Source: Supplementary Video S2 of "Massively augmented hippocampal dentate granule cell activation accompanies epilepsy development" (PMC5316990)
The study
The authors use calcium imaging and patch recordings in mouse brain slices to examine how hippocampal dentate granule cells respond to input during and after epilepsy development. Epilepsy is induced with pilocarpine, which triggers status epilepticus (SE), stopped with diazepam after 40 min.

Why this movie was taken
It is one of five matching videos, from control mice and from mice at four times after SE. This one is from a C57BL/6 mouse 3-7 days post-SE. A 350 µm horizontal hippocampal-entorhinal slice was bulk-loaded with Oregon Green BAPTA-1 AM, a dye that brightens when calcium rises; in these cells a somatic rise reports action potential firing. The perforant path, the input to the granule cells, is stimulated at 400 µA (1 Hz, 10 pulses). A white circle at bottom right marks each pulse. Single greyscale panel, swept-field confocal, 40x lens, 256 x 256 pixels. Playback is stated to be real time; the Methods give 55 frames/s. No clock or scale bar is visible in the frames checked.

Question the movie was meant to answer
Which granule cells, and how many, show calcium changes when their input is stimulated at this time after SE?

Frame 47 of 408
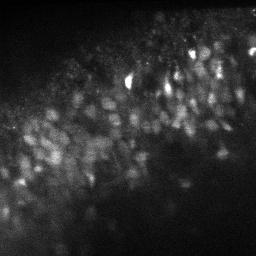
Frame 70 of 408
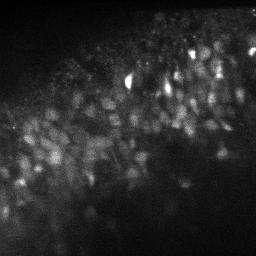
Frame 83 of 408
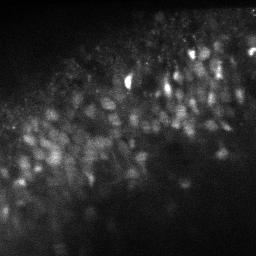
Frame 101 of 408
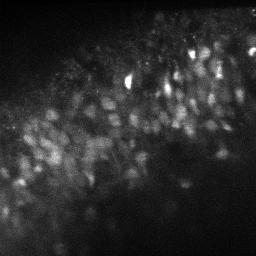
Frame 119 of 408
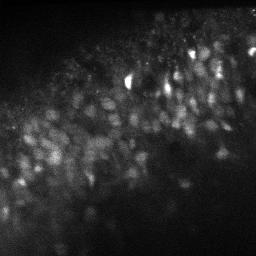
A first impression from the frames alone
Large early recruitment at 3-7 days that does not fit a steady worsening after SE. The notes count about 50 responding sites at pulses 1-2 and about 40 at later pulses, out of about 124, against 4-7 of 140 in the control movie. With the other notes' counts (2-11 of 165 at 14 days, 45-55 of 91 at 2-3 months, 36-44 of 169 at 6 months), granule cell recruitment looks biphasic: high early, near control at 14 days, high again later. If real, the early failure of the dentate gate probably has a different and reversible cause (for example acute changes in inhibition, chloride or release) from the chronic failure. Mossy fibre sprouting would probably be too immature to explain the early phase. There is only one slice per time point, so this may be slice variation.

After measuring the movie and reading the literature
Early brain-gate failure after seizures, then apparent recovery
In one brain slice per age, many memory-circuit "gate" cells fire within a week of a long seizure, few at two weeks and many again months later; the source paper already reports this pattern as its main result.

Granule cells of the dentate gyrus normally stay quiet when their input is stimulated. The first reader saw many fire 3-7 days after status epilepticus, few at 14 days and many again months later, and inferred an early, reversible cause distinct from the chronic one. One slice per age cannot test cause or reversibility, so the movies support only the pattern.

The pattern is there. With one automatic measure, and glow from neighbours subtracted, responders are 3 of 76 cells in control, 34 of 86 at 3-7 days, 3 of 57 at 14 days, 33 of 70 at 2-3 months and 37 of 99 at 6 months. Without subtraction they are 8, 61, 4, 58 and 61. The order survives noise matching, the whole field instead of my outline, and a simulation of the measured movement. Five-percent transients added at each pulse were found in 54 of 54 quiet cells at 14 days and 73 of 73 in control. Single added transients are missed more often at 14 days and 2-3 months, so per-pulse counts there are low. The 3-7 day fraction itself is soft, from 29 to 71% depending on subtraction. Weakening along the train occurs in other movies too.

The paper reports the same course. Medians at 400 uA are 21, 82, 43, 81 and 91%, from 6 to 23 slices. Inhibitory currents shrink, partly recover and shrink again. Blocking chloride extrusion adds recruitment in control and chronic slices but not significantly at 3-7 days; glutamine helps only chronic slices. The authors conclude that the two failures differ in mechanism.

Several points count against a tidy story. The 14-day median is twice control, from three mice, and I saw no direct test against 3-7 days. The 2-3 month baseline is about 38% in Fig. 6b but 81% in Fig. 1c. The early chloride claim rests on a non-significant rise from about 62 to 79% in eight slices. Controls look older than 3-7 day mice (inference), and fibre volley was not matched. No sprouting test at 3-7 days is reported. "Reversible" therefore describes different animals at different ages, and I put a true 14-day dip at 0.8 and a chloride cause particular to the early phase at 0.5.

Verdict: a real pattern in five of five single slices and the paper's headline result. The proposed split in mechanism is also theirs. Nothing new is shown; whether 14-day slices form a mixed group stays an open question.

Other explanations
1. Slice and set variation makes the 14 d dip. For: one movie per age; 7 slices from 3 mice; the movie (3-4 of 57, 5-7%) lies far below its group median of 43%; the 2-3 month baseline differs between figures (38 to 81%). Against: mIPSC, sIPSC, latency and transient amplitudes also return toward control at 14 d. About 0.2.
2. Different stimulus efficacy. Against: normalised fEPSP curves do not differ and picrotoxin recruits about 90% in every group. Not settled: curves are scaled to their own maximum, so fibre volley was never matched. About 0.1 as a contributor.
3. Age. Controls were 9-11 weeks except two older mice; SE was at 6 weeks, so 3-7 d mice are about 7 weeks and not age-matched (inference). Untested; about 0.1 as a contributor.
4. Glow from neighbours. Shown: it cuts 3-7 d from 61 to 34 or 25 of 86, but not the order.
5. Easier detection after calbindin loss. The paper raises it; single-spike transients are 6.6% in control and 10.9% at 2-3 months. Added 5% trains were found in 73/73 control non-responders. Below 0.05 as the cause.
6. Motion or noise: tested and rejected.

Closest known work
PMC5316990 (opened, source): same movies, same two-phase recruitment, same early-chloride against late-gliosis split. What the first reader adds: nothing on the main claim.
PMC4886220 (passages opened), nearest independent paper opened: rat granule cells in vivo fire more in the latent phase; it cites an early GABA reversal shift. It differs in species, in vivo method, and has no control-to-chronic series.
PMC2211568 (Pathak 2007; could not be opened): early chloride disruption, known to me here only through citations in the two papers above.
PMC2871782 (abstract only): recurrent excitatory circuits in the dentate of pilocarpine mice with epilepsy.
Left as new: no finding; only an open question about spread at 14 days.

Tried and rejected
Rejected by test: noise difference, motion, my hand-drawn outline, and missed small responses as sources of the order. A within-train fall special to 3-7 d was rejected. First segmentation over the whole field included molecular layer and hilar debris, so fractions were re-made inside the layer.
Not possible: replicate slices, matched fibre volley, chloride reversal, animal identity.
Searches found no independent replication of the two-phase course; that is weak evidence, as only open papers' titles and abstracts are searched.

